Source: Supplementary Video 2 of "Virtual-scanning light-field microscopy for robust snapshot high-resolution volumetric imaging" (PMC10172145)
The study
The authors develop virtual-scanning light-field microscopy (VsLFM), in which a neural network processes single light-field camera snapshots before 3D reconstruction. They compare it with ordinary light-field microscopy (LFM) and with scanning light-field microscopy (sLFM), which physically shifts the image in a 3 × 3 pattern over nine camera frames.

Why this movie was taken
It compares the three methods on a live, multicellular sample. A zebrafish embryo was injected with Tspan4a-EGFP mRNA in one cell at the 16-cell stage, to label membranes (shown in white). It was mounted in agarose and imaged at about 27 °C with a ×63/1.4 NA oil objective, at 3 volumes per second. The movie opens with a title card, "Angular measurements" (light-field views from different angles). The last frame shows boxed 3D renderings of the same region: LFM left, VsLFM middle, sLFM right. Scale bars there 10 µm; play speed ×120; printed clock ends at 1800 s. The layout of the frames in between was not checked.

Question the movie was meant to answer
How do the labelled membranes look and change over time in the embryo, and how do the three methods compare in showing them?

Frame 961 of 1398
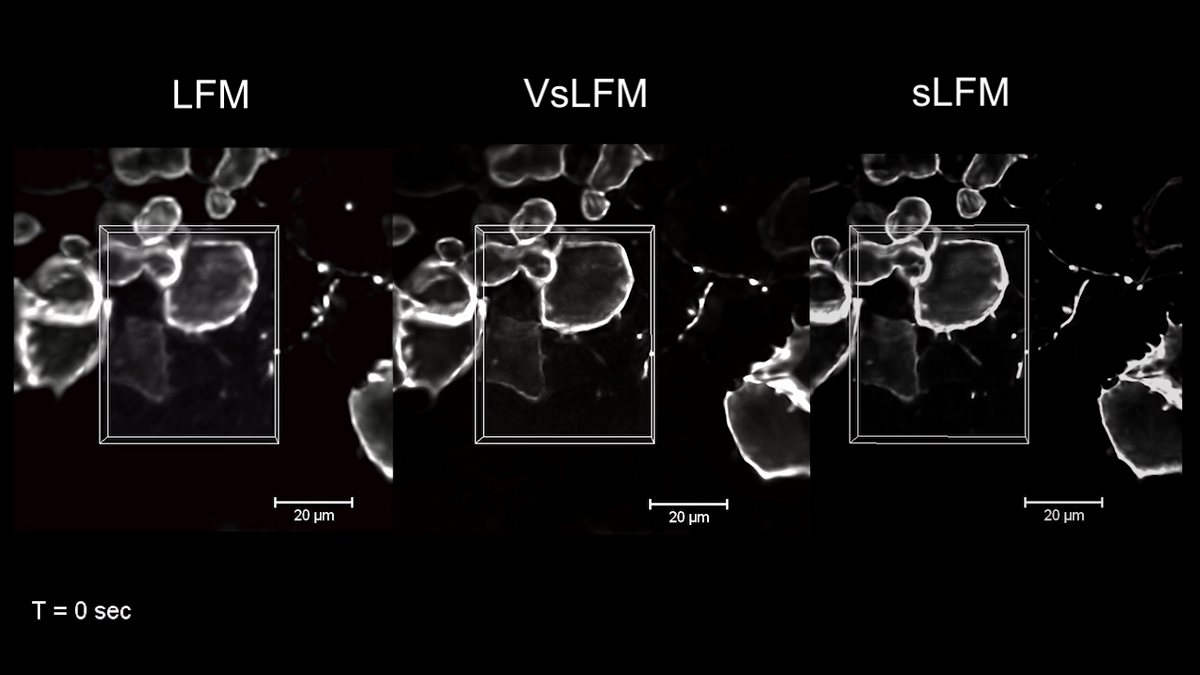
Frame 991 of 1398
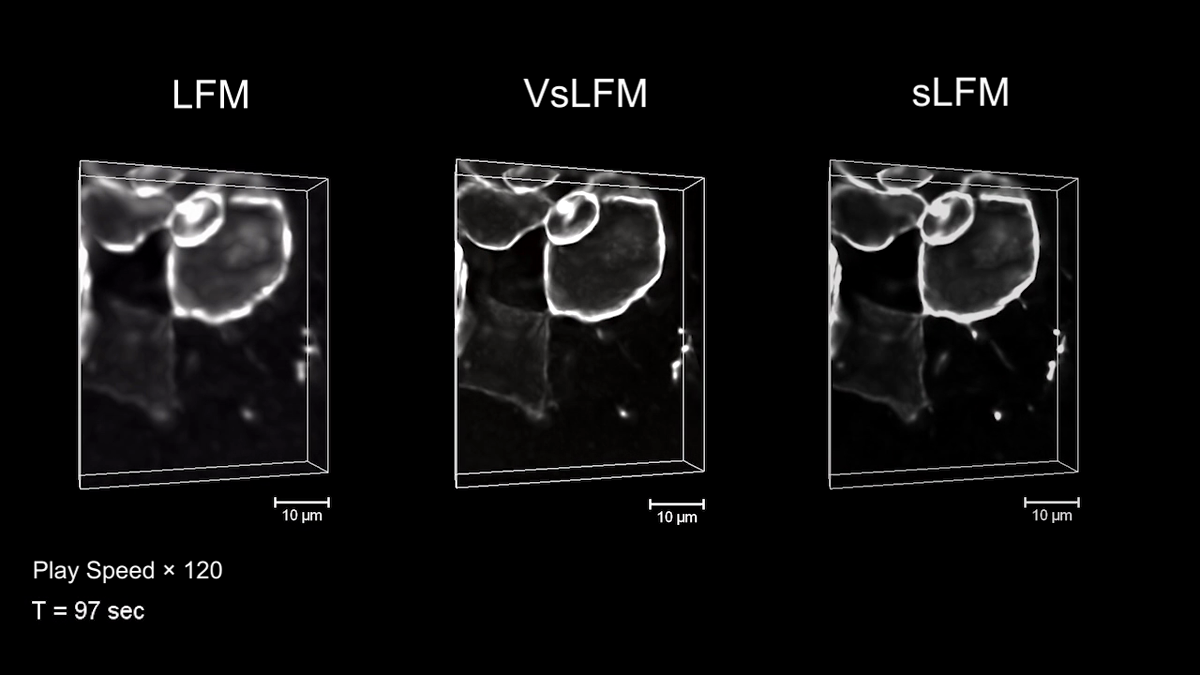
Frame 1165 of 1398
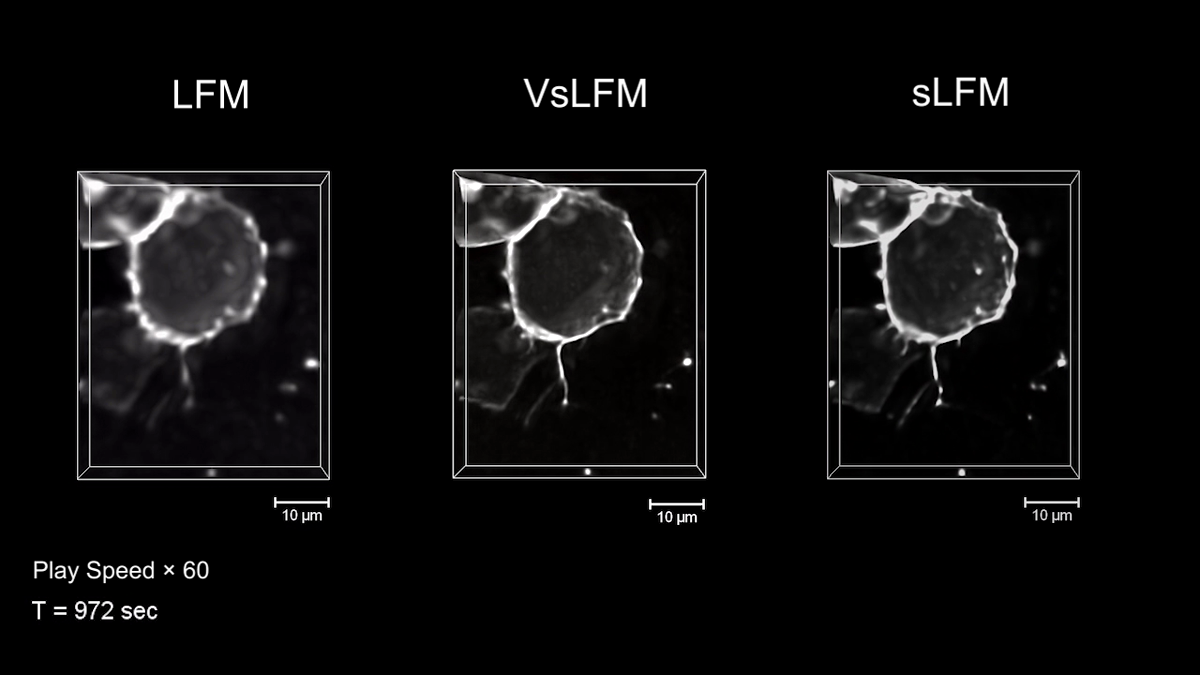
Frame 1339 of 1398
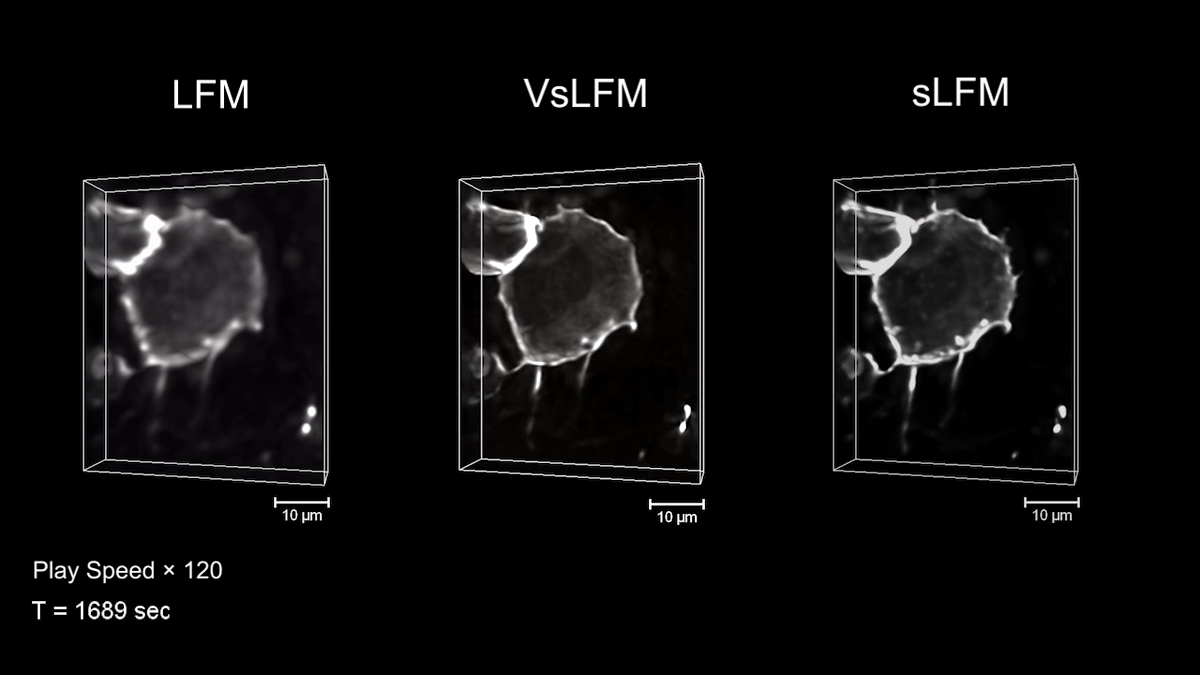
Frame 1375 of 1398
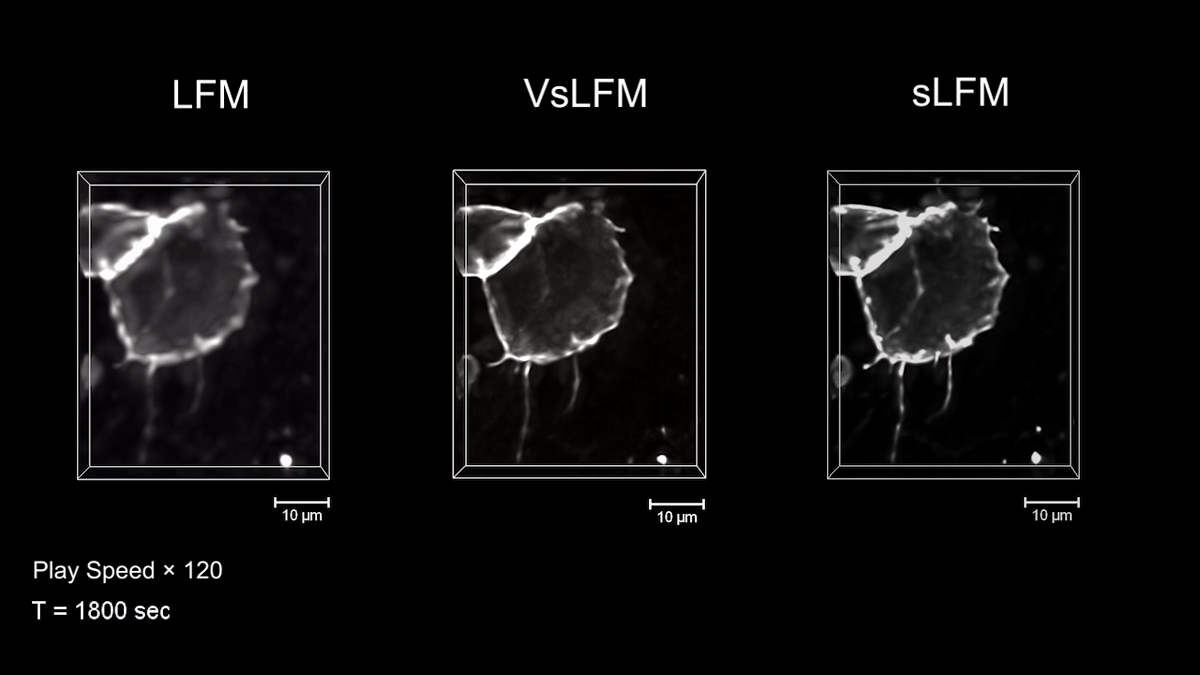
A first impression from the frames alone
Strand lengthening and bead drift share a direction, suggesting that relative tissue shear draws the strands out. Seen: the lone bead moves away from the cell before about 1010 s. The main basal strand lengthens from about 14 to 18 µm between about 1150 and 1347 s, mostly by advance of its tip. The bright beads beside the cell stay nearly level until about 1000 s, then move the same way, reaching the lower part of the box by 1800 s. Known: pulled membrane tethers lengthen at the speed of whatever holds their tips. Inference: similar directions and speeds of about a micrometre per minute make passive tether extrusion by a moving unlabelled layer more attractive than independent filopodial growth, which is often faster. The bead and strand movements only partly overlap in time, so the link is a hypothesis.

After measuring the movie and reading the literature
Embryo cell's thin strand outruns nearby beads
In one zebrafish embryo cell, a thin membrane strand lengthened for about five minutes roughly three times faster than nearby bright beads drifted, so the movie does not show that moving tissue pulled the strand out, though it cannot rule out some pulling.

The tests that would settle this finding cannot be made here. The movie has one label, flattened renderings and no perturbation, so neither pulling by tissue nor actin-driven growth is shown. Everything below concerns one strand of one cell in one embryo.

The strand's growth is real. With the camera static it lengthens from 12.2 µm at 962 s to 18.5 µm at 1296 s, mostly by tip advance, while the cell edge retreats only 0.15-0.25 µm/min. Beads do drift in the same general direction, the lone bead at about 0.8 µm/min before 971 s and the side beads later.

The similarity of speed does not hold. At 962-1130 s the tip moves at 1.45 µm/min in sLFM and 1.21 in VsLFM. All 3 of 3 side beads tracked then move at 0.14-0.51, with intervals that do not overlap the tip's. Timing also differs: at 1287-1800 s the strand no longer grows, while the brightest bead moves about 0.9-1.5 µm/min, a range that reflects uncertain bead identity through rotating views. Before growth, the branch that becomes the main tip moves 9.5-10.7 µm sideways with little net descent. The side beads sit on threads rather than floating free.

Some results go the other way or decide nothing. Tip and beads share a downward component. One bead briefly steps faster than the tip. The cross-correlation the reader asked for was uninformative, since beads do not correlate consistently with each other either. A faint line, perhaps a neighbour's border, lies near the strand's foot and moves about half as far as the tip at 940-1140 s before the strand crosses it; detection is marginal at several times and fails at 740-890 s. Beads at another depth could miss a layer that does hold the tip.

I favour a filopodium-like protrusion with its own tip dynamics (about 0.45), over passive tether extrusion (0.25), retraction fibre or bridge (0.15) and projection or drift (0.15).

The paper mentions only 'fiber movements'. Figs 1-4, opened, do not show the embryo; captions of Figs 5-6 describe other samples. Supplementary Fig. 13, the one figure of this experiment, was not available. In killifish, drag by a moving layer and autonomous filopodium-like protrusion toward its borders are already separated experimentally (PMC5465322). What remains here is one strand's kinetics, a new case of a known kind and of low interest.

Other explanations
1. Tether drawn out by a moving layer (first reader). For: shared downward component; the faint line at the foot moves the same way; the tip slows as a whole when the cell edge moves with it. Against: the line moves about 12 px at 940-1140 s against about 23 px for the tip, the strand later crosses it, 3 of 3 side beads are slower, and the strand does not grow while beads move fastest. The layer holding the tip could be unlabelled and unseen. About 0.25.

2. Retraction fibre or cytokinetic bridge. For: Tspan4a marks retraction fibres; forks, beads and base retreat are present. Against: tip advance, not base retreat, gives most of the length. About 0.15; more plausible for the beaded side threads.

3. Depth, projection or field drift. For: only projected positions are available, and one round cell in the angular view shifts about 20 px. Against: tip and beads differ in speed within the same static frames, a dim polygonal cell shifts only about 3 px, and sLFM and VsLFM agree. As main cause of elongation about 0.15; as part of the shared direction it cannot be excluded.

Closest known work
Nearest opened: PMC5465322 (passages read). Annual killifish deep cells adhere to the enveloping layer, are dragged by its spreading, and also move by F-actin-rich filopodium-like protrusions toward its cell borders. Same: teleost early embryo; drag by a moving neighbour layer and autonomous protrusion. Differs: species, whole cells, with actin label and perturbations. Left as new here: only the kinetics of one strand relative to nearby beads in one zebrafish cell, with no mechanism.

- PMC9616887 (passages read): Xenopus filopodia pull on epithelial vertices; feet on junctions are alike, direction of force differs.
- PMC5561127 (passages read): zebrafish olfactory axons lengthen as cell bodies leave anchored tips; here the tip advances.
- PMC3102083 (passages read): zebrafish gastrula bridges, tethers between sister cells averaging 215 µm; here about 18 µm with no labelled partner seen.
- PMC10698254 (passages read): Tspan4a migrasomes in zebrafish gastrulation; bears on beads only.
- PMC11994454 (passages read): csLFM follow-up; its zebrafish work is larval calcium imaging.
- PMC6689027, PMC3888416, PMC6086664: search abstracts only.

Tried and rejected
- Angular-view template tracks of 'small round' and 'bright cell' locked onto the printed box; the right-hand node track jumped.
- Connected-component strand tip failed when the strand dimmed; replaced by a corridor threshold, then a background-subtracted ridge at three thresholds. My first statement that the late VsLFM fit was unusable is replaced by the a check values at thresholds 10 and 20.
- Automated faint-line peak picked the lone bead and strand; replaced by a line search with shuffled null, which missed the line at 740-890 s although it is visible.
- Bead A at 1130-1296 s: identity switch, speed dropped.
- Velocity cross-correlation, the reader's own test: no consistent bead-bead correlation and about 24 points, so uninformative.

